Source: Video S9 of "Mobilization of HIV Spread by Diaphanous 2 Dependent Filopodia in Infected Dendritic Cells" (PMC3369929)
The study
The authors infect human monocyte-derived dendritic cells (DCs) with fluorescently tagged HIV, mix them with CD4 T cells from the same donor, and film live to learn how newly made virus passes from DC to T cell.

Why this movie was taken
It follows virus-associated movement around one infected DC among CD4 T cells (mixed at 1 DC to 3 T cells, about four days after infection). Green is HIV-iGFP, virus whose Gag protein carries eGFP, so Gag-producing cells and viral particles are green; exposure is set for dim particles, so the infected cell body looks overexposed. Grey is transmitted light (DIC), showing all cells. Coloured circles, lines and numbers are not fluorescence: they are particle tracks added in ImageJ, which accumulate over time. Single panel, one focal plane, 60x objective. The caption gives a duration of 4 min 41 s, though the matching figure says 3 min; no clock or scale bar is visible.

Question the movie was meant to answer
How do the tracked points around an infected DC move over several minutes, and what, if anything, do neighbouring CD4 T cells do meanwhile?

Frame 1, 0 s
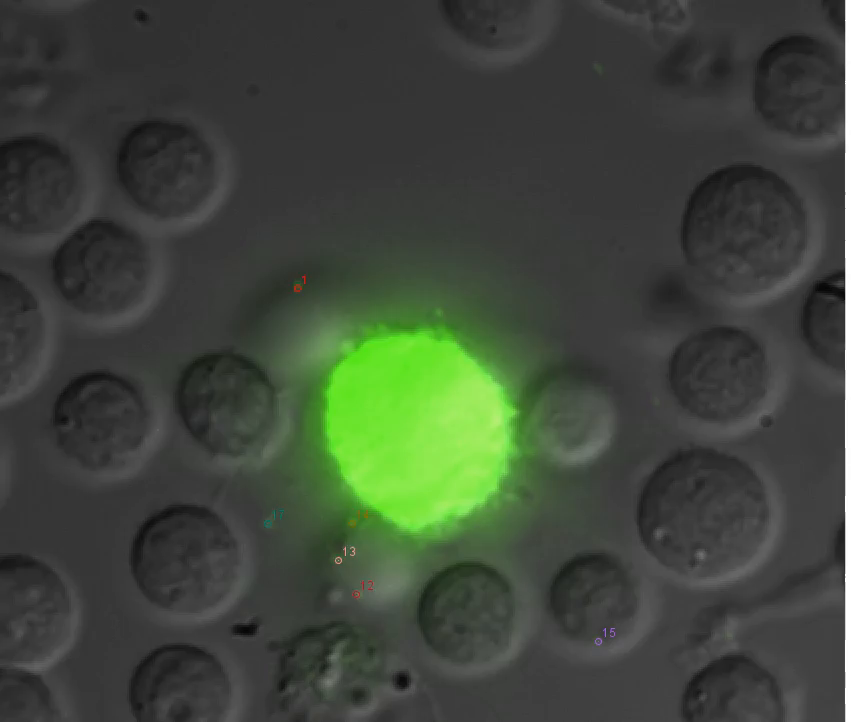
The dendritic cell at the centre is making HIV: Gag-iGFP fills it so strongly at this exposure that its interior, including any internal virus compartment, cannot be read. Four days after infection, that much Gag most likely reflects new synthesis rather than captured inoculum. In infected cells generally, Gag gathers at membranes, assembles and buds. In DCs, virus can also sit in surface-connected pockets and pass to CD4 T cells across close contacts called virological synapses. DCs also extend thin, actin-based processes that could carry virus beyond the cell body, and the movie can test whether particles move freely, ride such processes or travel with T cells.

For now, the DC is compact, with a fringe of short, Gag-positive projections or surface-attached particles. Most surrounding cells, probably mainly T cells, are round and lack obvious Gag signal. The three bodies closest to the DC, at its upper-left, right and lower sides, are pale and blurred, so they are probably T cells lying out of the focal plane, and any contact they make cannot be judged. Several tracked points already lie away from the DC body: 17 is in open space, 12, 13 and 14 overlie the blurred lower body, 1 lies at the rim of the upper-left one, and 15 at the edge of a more distant round cell. A single frame cannot tell whether these are free virions, particles on unseen processes, or virus bound to T cells.

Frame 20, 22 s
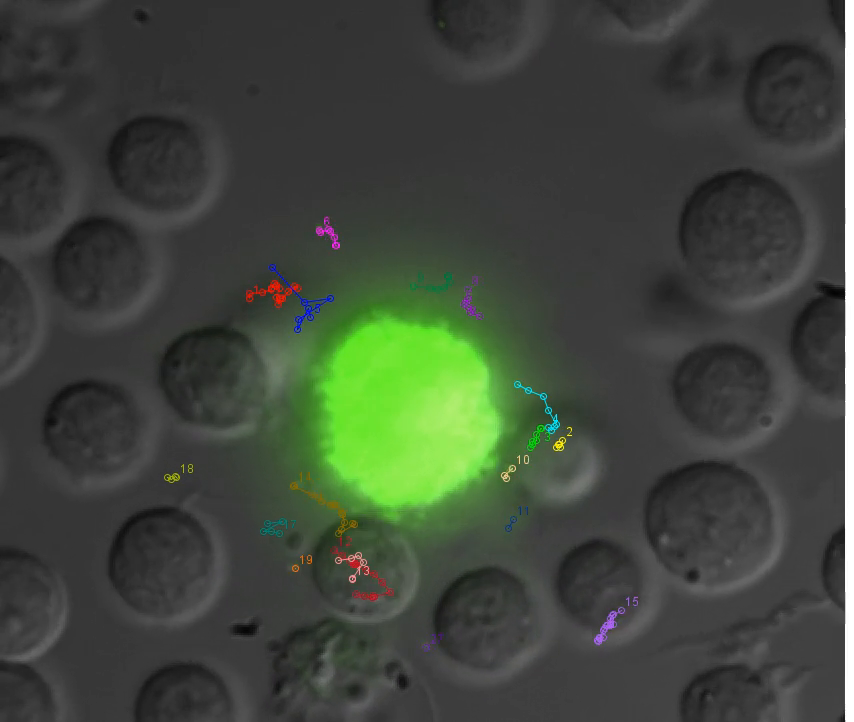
Virus-associated points around the DC are moving mostly within small territories. A free virion, about 0.1 µm across, should diffuse many micrometres in 20 s, yet points 1, 2 and 3 shuttle within a fraction of a cell diameter. They are therefore probably tethered, perhaps to fine DC processes too thin or out of focus for DIC, or to the blurred T cells they lie beside. Points 4 and 14 behave differently: 4 travels quickly from beside the DC to the neighbouring round cell and then slows, while 14 first lingers, then runs along the DC's lower-left flank. Such runs could reflect transport along a process, or the process itself sweeping. Tracks 13 and 17 stop growing early, as expected if points leave the focal plane.

The DC body itself shifts upward by about a fifth of a T-cell diameter, and its fringe keeps changing shape. The blurred body at its lower edge sharpens into a round cell, probably a T cell, so it was a neighbour above or below the plane all along. Tracks 12 and 13 overlie that cell, but 13 ended before it was sharp, so overlap alone does not show transfer.

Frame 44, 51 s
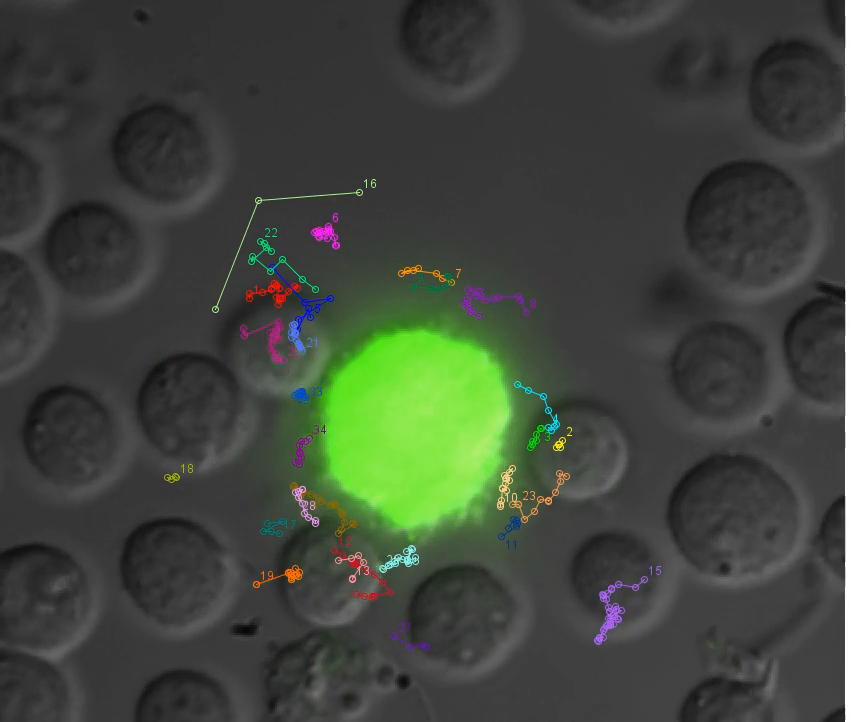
The DC now has tracked virus on almost every side, nearly all of it within about one cell diameter, consistent with a halo of virus held near the producing cell. Points 6 and 33 stay confined, probably by tethers. Point 16 instead leaps about a T-cell width twice and then is lost, as expected of a free virion carried by diffusion or flow, although a mislinked track could look the same.

Movement is not purely outward. Point 23 runs from beside the neighbouring right-hand cell back toward the DC, while 29 lingers and then drifts toward the lower cell. Such two-way traffic fits unseen flexible or retracting DC processes better than one-way release.

Meanwhile two probable T cells come into focus beside the DC, on its upper-left and right flanks, and other cells shift slightly; being round, they may be jostled rather than crawling. Point 15 moves the same way as its T cell, suggesting attachment. No T cell shows a clear synapse or obvious Gag transfer.

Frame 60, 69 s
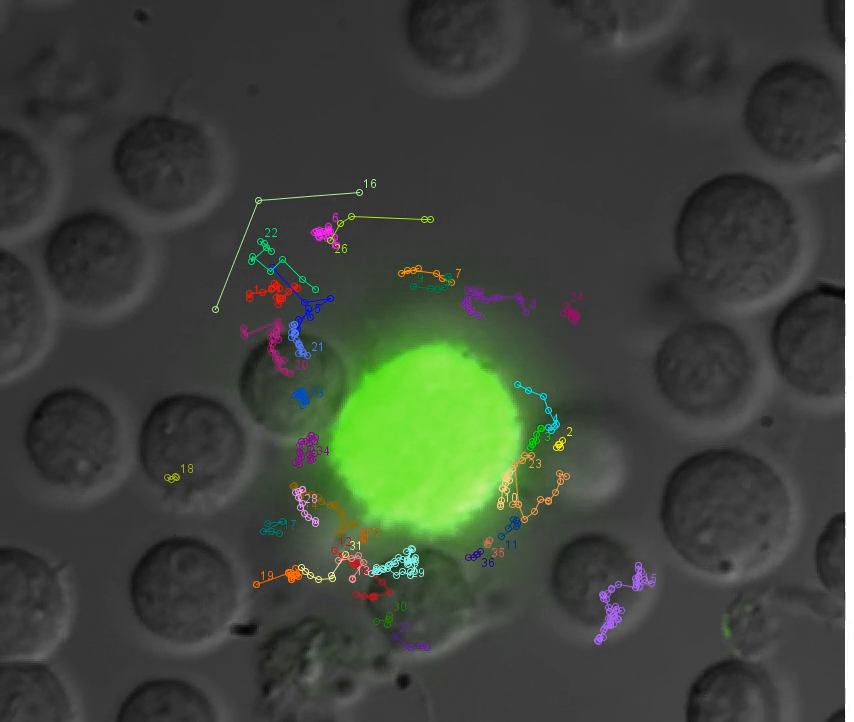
Virus around the DC keeps shuttling both ways, and the T cells now move independently of several tracked points. The upper-left T cell slides down against the DC and over point 33, yet 33 stays in its small territory. A T cell is therefore not what holds 33; an unseen DC process probably is. Point 15 now weakens my earlier suggestion of attachment to its T cell, because the cell shifts toward the DC while 15 lingers at its far edge.

Point 31 starts where 19 was confined and runs inward to the DC's lower edge, fitting virus on a retracting or bending process. Point 26 leaps most of a T-cell width, then slows near point 6, perhaps a free particle being caught, or a mislinked track.

The lower T cell closes in on the DC as its lower-left neighbour leaves focus. Several right-hand cells also edge inward, so tugging by processes or medium flow are both possible. The faint signal over the lower cell could be DC glare, so it does not establish transfer.

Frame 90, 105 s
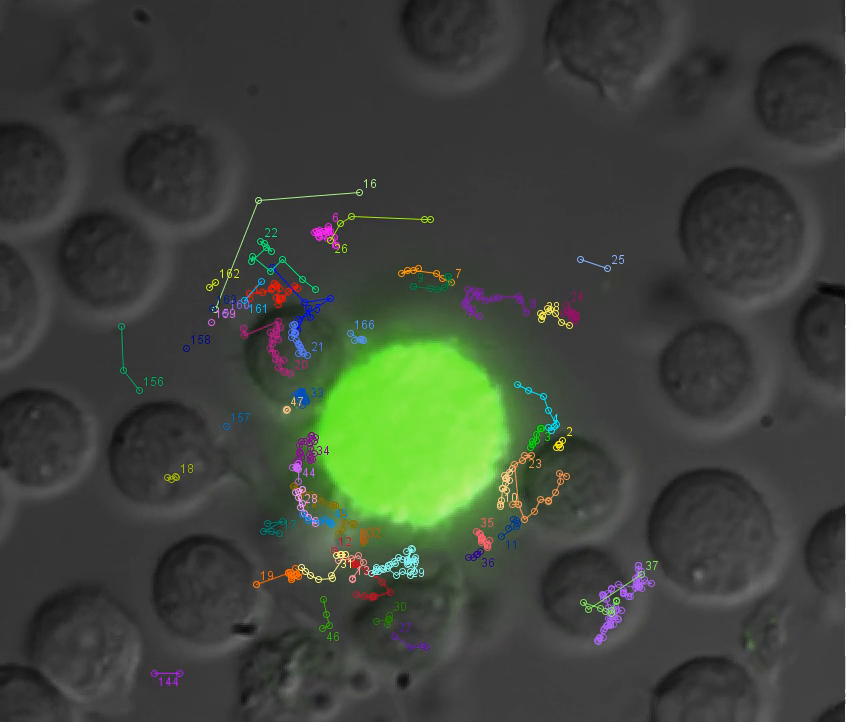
The right-hand T cell settles into focus against the DC's flank, beneath older tracks 2 and 23. Other contacts are less steady. The upper-left T cell slides back upward after its earlier descent, while the left-hand T cell backs away with its near side drawn into a point facing the DC. That point could be the T cell's own tail, or membrane pulled by an attached, unseen DC process. The hazy shape along the DC's lower-left flank is probably not such a process but the T cell that lost focus there by 69 s, still lying against the DC out of the plane. A second pale blur above the DC around 79–91 s may be another out-of-focus cell. Neighbouring cells move in differing directions, so uniform medium flow is an unlikely cause.

Virus stays held near the DC: 35 jitters in place, while 44 starts in 34's territory and slips along the DC's flank toward 28's. Brief tracks such as 25, 144 and 156–162 appear farther out, suggesting released virus or process tips crossing the focal plane, or simply mislinking. Point 37 shuttles over the lower-right T cell, including one long step, but that overlap does not establish binding or transfer.

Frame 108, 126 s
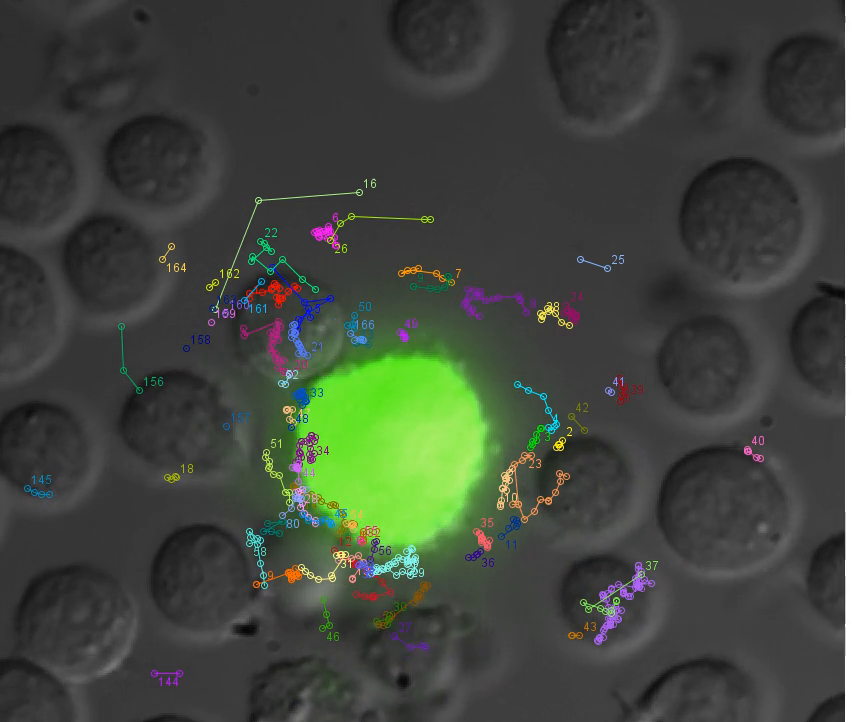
The DC body keeps shifting, down at first and then toward the left-hand T cells, by about a quarter of a T-cell diameter; its earlier moves were of similar size, so it has been restless from the start. Its outline grows less round, with a straighter side facing the upper-left T cell by the end. Cortical actin or adhesion could pull it, but a push from neighbouring cells is possible. The left-hand T cell loses its point and moves back toward the DC, whereas the right-hand contact loosens, so these contacts do not look like stable synapses. The cell below becomes ruffled and irregular as it moves away from the DC, while the blurred T cell at the DC's lower-left side stays close to it.

Point 49 stays confined above the DC for its brief track, which suggests it is held by the substrate or a flexible process. Point 51 climbs outward along the left flank, 58 makes a long step and then jitters, and 59 runs from the DC's lower side over the lower cell, without proving transfer.

The T cell farther above extends a ragged tip and then smooths into an oval, and a lower-right one also becomes pointed. This revises my suggestion that the round cells may only be jostled: some actively change shape.

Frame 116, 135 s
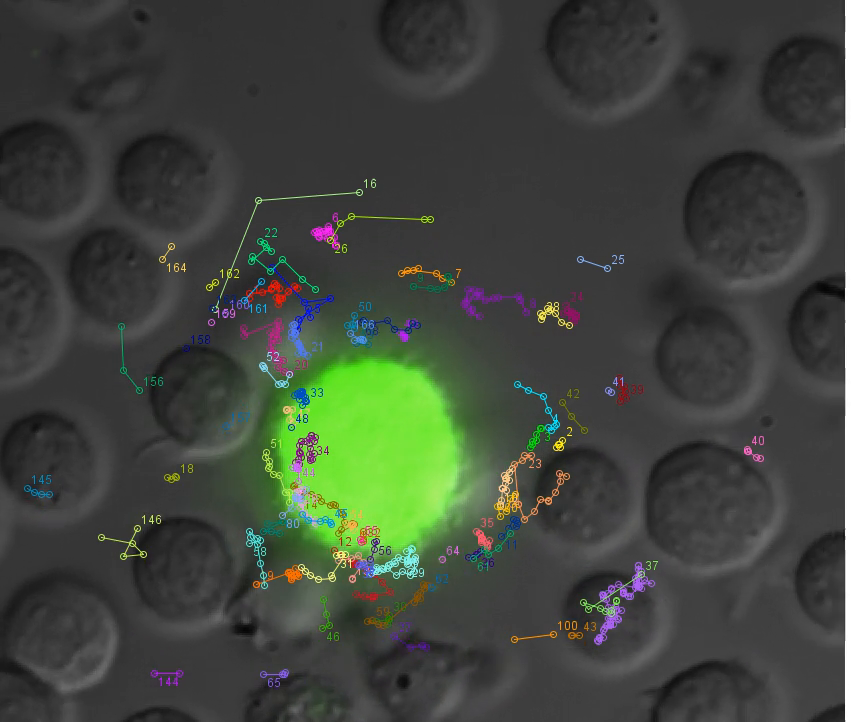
The DC extends a visible process toward the right-hand T cell: at 129–131 s a thin, straight strand runs from the DC's right flank to that cell's near edge, over about half a T-cell diameter, and by 133–135 s it has shortened to a stub or left focus as the body moves away. No Gag spot can be placed on it, and an origin from the T cell is possible, but it is the first line in DIC that could tether the two. New points 60 and 61 appear just below it, and 61 runs along that side, as virus on such a process might. By 135 s a separate, broader pale patch appears at the same flank; it resembles the blurred T cells seen earlier beside the DC and is probably another cell out of the plane.

The DC body keeps moving toward the left-hand T cells, by roughly a quarter of a T-cell diameter. The upper-left T cell drops out of focus, but a pale blur remains against the DC there, so contact may persist out of plane; the DC's straight side rounds up. The left-hand T cell moves up and toward the DC, with a thin strand at its rear, whereas the lower-left one backs away, arguing against simple medium flow.

Point 68 shuttles near 49, and 52 runs outward. The DC now covers older tracks on its left; that is not virus re-entry. Gag transfer remains unproven.

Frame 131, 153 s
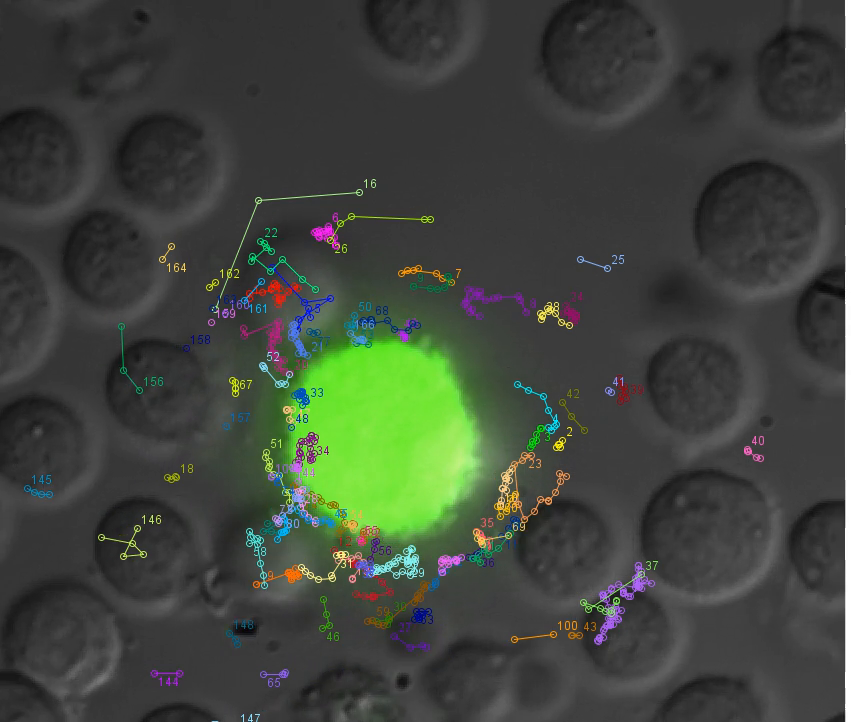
The DC stops drifting toward the left-hand T cells and swings back the other way, up and toward the right, by roughly a quarter of a T-cell diameter. This corrects my picture of a sustained slide: the body is rocking, perhaps through shifting adhesions or tension in processes, rather than migrating steadily. The left-hand T cell withdraws quickly around 139–143 s and loses its rear strand; as it goes, a thin, straight line briefly spans from its near side toward the DC and the blurred upper-left T cell. That line could be a tether being stretched or a T-cell retraction fibre. The lower-left T cell also backs off, and the right-hand one slips downward, so no contact in this plane matures into a visible synapse.

Point 67 appears in the space the left-hand T cell is vacating, so virus at that spot is not carried away by the T cell, but its track ends within a few seconds. Points 63 and 64 jitter in place while the DC moves, as expected for virus held by flexible processes or the substrate. Point 69 starts beside 35, then steps toward the right-hand T cell without showing transfer. The pale patch on the DC's right flank is rounded by about 140 s and now partly overlaps the body, fitting an out-of-focus cell against the DC.

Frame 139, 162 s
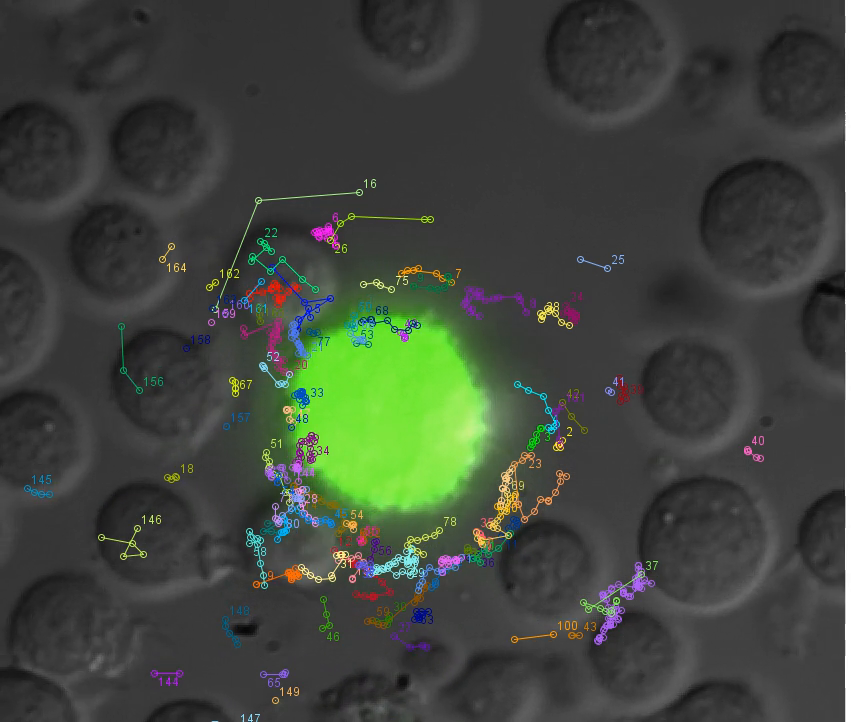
The DC body keeps moving upward, by roughly another quarter of a T-cell diameter, and two of its neighbours come back into view against it. The pale, rounded profile sharpening beneath its lower-left edge is probably the T cell that left focus there by 69 s, and the upper-left T cell also begins to sharpen above the DC. Both seem to have stayed beside the DC out of the plane while it moved, which fits attachment, though no clear synapse is visible.

From about 158 s a faint, straight filament projects from the DC's right flank into open space, longer than half a T-cell diameter and touching no cell. It is most likely a DC filopodium, although no Gag spot can be fixed to it.

Virus moves point by point. Point 78 starts below the body near 29's territory and runs up toward its receding lower edge, as expected for virus on a process being drawn after the cell. Point 69 also appears to climb along the right flank, whereas 75, above the DC, slips sideways toward the right.

The lower-left T cell now shows a knobby projection facing the DC, which could be its own tail or membrane stretched by an attached process. The left-hand T cell edges back toward the DC. No Gag transfer is visible.

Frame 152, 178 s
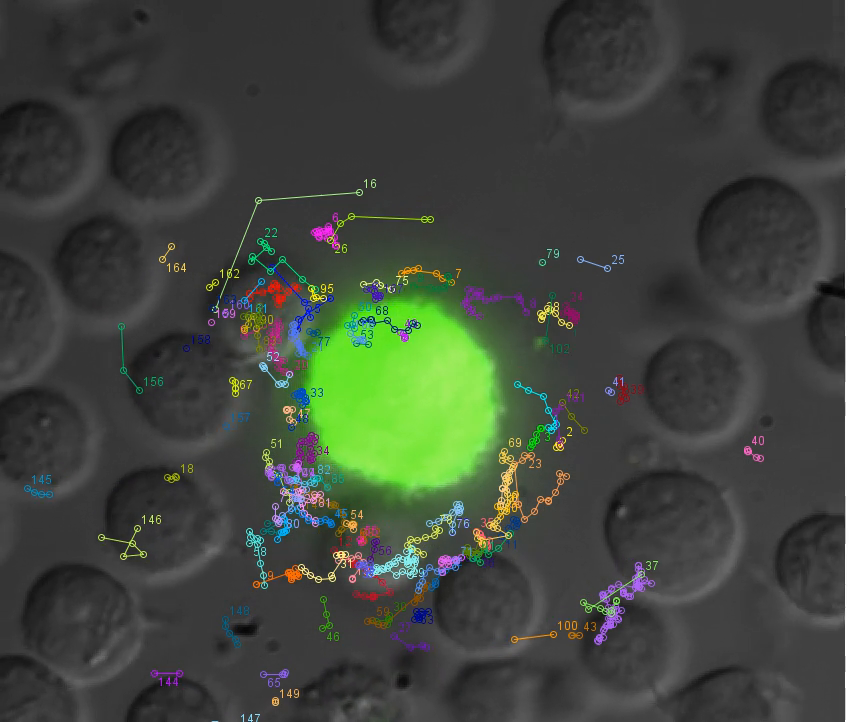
The DC body keeps pulling up and to the right, away from the left-hand T cells, while some virus beneath it trails in the same direction. Point 76 takes over near the end of 78's run, climbs toward the receding lower edge, then jitters. This again fits virus on a flexible process drawn after the cell. Points 90 and 167, near the upper flank, are confined; 90 overlies the upper-left T cell, so it could be held by either cell.

The T cells around the DC shift places. The right-hand T cell slides leftward and down beneath the DC, while the lower T cell, blurred again, moves rightward under the DC to meet it. These opposing movements argue against uniform flow. The left-hand T cell advances toward the upper-left one, and by the end a thin strand joins those two T cells; it is probably T-cell membrane rather than a DC process. The lower-left T cell loses its knobby projection and rounds up, so that extension was transient.

At 178 s, a dim Gag spot shows at point 102, detached from the body in this plane; no T cell there is receiving it.

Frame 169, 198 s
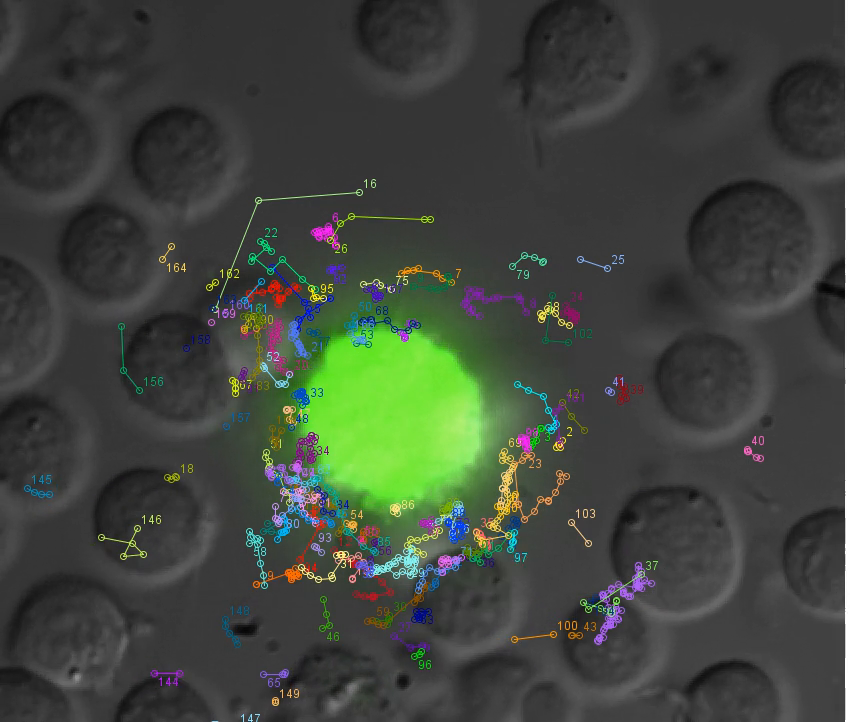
The DC body reverses again, drifting down and toward the left-hand T cells by about a fifth of a T-cell diameter, so it is rocking rather than migrating steadily. A pale body reappears at its right flank, as at 135 s, moving with it. Because other pale, blurred bodies beside this DC have sharpened into T cells, this is more likely a cell riding against the DC out of the plane than a sheet of its own membrane. The lower T cell, also blurred, stays beneath the DC next to the right-hand T cell that has moved there.

Point 86 jitters just below the DC but its track ends by about 187 s, before the edge returns, so it says little about how virus responds; 88–89 jitter near where 76 ended, as expected for flexible tethering. Point 83 runs down the gap facing the left-hand T cell until about 187 s. The upper-left T cell slides downward through the same place, so 83 may ride that cell's surface, or a process lying beside it. The Gag spot at 102 steps sideways and is lost, probably leaving focus.

Far above the DC, a T cell draws a ragged tip into a long, thin strand as its body shifts away, probably a tail still stuck to the substrate. Its distance from the DC shows that such points need no DC pull. No clear synapse or Gag transfer appears.

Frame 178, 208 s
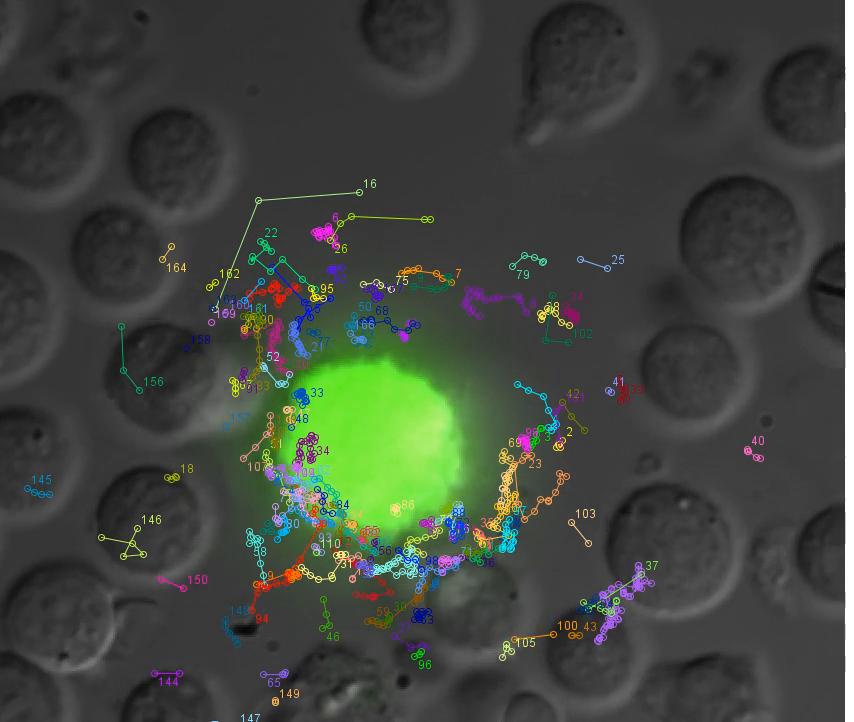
The DC body continues its swing down and toward the left-hand T cells, moving about another third of a T-cell diameter, mostly after 202 s, and the upper-left T cell travels with it. That T cell, now blurred, slides down between the DC and the left-hand T cell, where it shows as a pale veil. Moving alongside the DC in the same direction fits a T cell attached to it, although crowding could also carry it.

Point 107 starts near 48 and heads into the same gap, alongside this sliding T cell, so virus may be moving on that cell or on a process joining it to the DC. Track 94 extends past the lower-left halo, perhaps on a sweeping process or after release. Older marks uncovered at the DC's upper edge are finished tracks and do not show whether virus stayed behind.

The T cell beneath the DC gains a pale patch because the blurred lower T cell passes across its near side, so this is not transfer. Far above, the T cell's long strand shortens into a thick cone, which supports a tail being retracted. The lower-left T cell draws away with a thin strand behind it, probably another such tail.

